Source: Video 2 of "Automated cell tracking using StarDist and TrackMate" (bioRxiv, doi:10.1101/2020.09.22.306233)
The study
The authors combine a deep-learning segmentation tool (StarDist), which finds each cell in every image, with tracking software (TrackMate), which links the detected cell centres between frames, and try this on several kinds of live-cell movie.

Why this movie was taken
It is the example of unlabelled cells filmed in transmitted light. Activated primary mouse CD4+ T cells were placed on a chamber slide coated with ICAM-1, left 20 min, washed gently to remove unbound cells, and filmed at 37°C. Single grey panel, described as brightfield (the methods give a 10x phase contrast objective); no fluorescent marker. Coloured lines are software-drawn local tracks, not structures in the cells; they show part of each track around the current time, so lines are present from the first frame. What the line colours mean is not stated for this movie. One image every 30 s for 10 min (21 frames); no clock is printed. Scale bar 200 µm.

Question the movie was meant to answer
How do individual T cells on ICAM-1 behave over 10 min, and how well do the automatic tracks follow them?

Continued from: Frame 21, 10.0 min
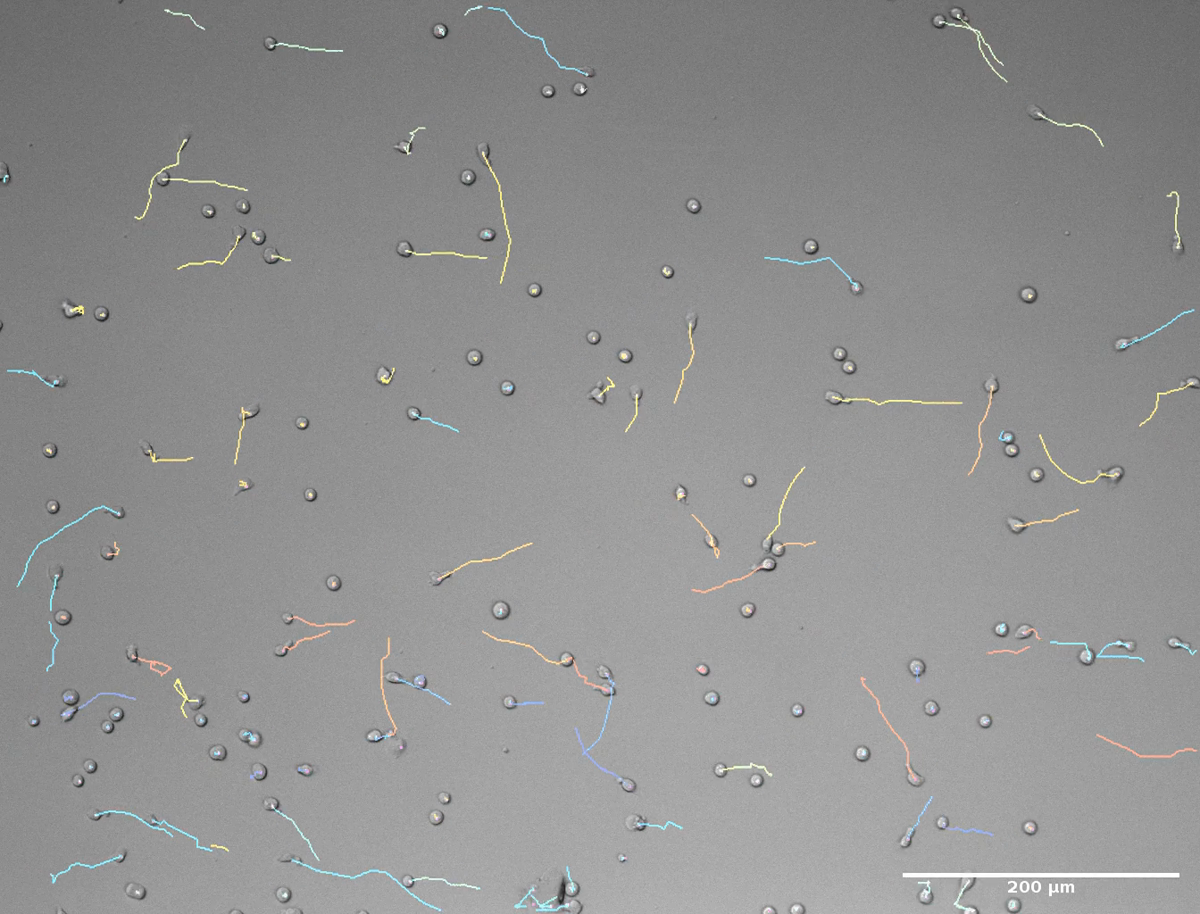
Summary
The polarised T cells crawl on ICAM-1 under self-generated polarity. In T cells generally, LFA-1 grips ICAM-1, actin extends the front and myosin II pulls in the rear; none of these molecules is visible here.

At 0.0 min the population was already mixed, with round cells beside elongated or knobbed ones. By 1.5 min the polarised cells were moving on many different headings, knob at the rear where one could be seen, while most round cells barely shifted. About ten smooth round cells moved during the movie, nearly all along one heading, probably carried by fluid. From 3.0 to 7.5 min crawlers alternated between spread and compact shapes, probably through repeated protrusion and contraction. Between 7.5 and 9.0 min one round cell began crawling, one crawler nearly stopped, and one stalled cell turned back.

Contact had mixed outcomes: some cells passed neighbours, some stayed together and some separated. At 10.0 min crawlers and resting cells still coexisted. Cells that came into focus during the movie were probably settling from suspension.

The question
The movie answers the behaviour part clearly at the descriptive level. Many polarised cells crawl at roughly 10-20 µm/min, while nearly half of the cells followed for 7 min or more shift by less than 1 µm/min. One cell left of centre covers about 175 µm on a nearly straight path (0.0, 3.0, 6.0, 7.5 and 10.0 min). Without an ICAM-1-free control or LFA-1 block, dependence on ICAM-1 is not shown.

Tracking is answered partly. Lines follow isolated cells well, but merge or break at contacts (2.0, 7.5 and 9.0 min), and zigzags beside a dark object at the lower edge at 10.0 min are probably not migration. Drifting round cells are tracked as faithfully as crawlers, so a mean speed over all tracks would mix the two. No manual tracks are shown, so accuracy cannot be measured.

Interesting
Smooth round cells across the field slide at about 8-12 µm/min, nearly all within about 30° of one direction, and settling cells shift that way too, whereas elongated cells show no preferred heading. Slow fluid drift of weakly held cells fits best; crawling toward a shared cue remains possible, and a flake at the lower edge moves the opposite way. I am confident of the common heading, moderately of the cause. Tracer beads and interference reflection imaging of contacts would test it. In other work T cells crawl randomly on ICAM-1 without flow and turn upstream under strong flow (PMC10651737), so any drift here is probably too weak to steer crawlers.

The upper-right pair starts about 18 µm apart, is touching by 4.0 min and travels about 100 µm in all; a third cell nearby takes a similar heading. Adhesion, a local cue or coincidence could explain this. Their path lies about 25-45° off the drift, so drift could contribute but not explain it all. Comparing neighbour headings with shuffled pairs, then blocking adhesion or chemokine receptors, would test it.

Some cells start, stop or reverse within about a minute, suggesting that resting and crawling are interchangeable states for part of the population. I am confident of the switches, but their frequency needs longer movies. Viability dyes and actin and myosin reporters would separate dying cells from resting ones and show what changes first.

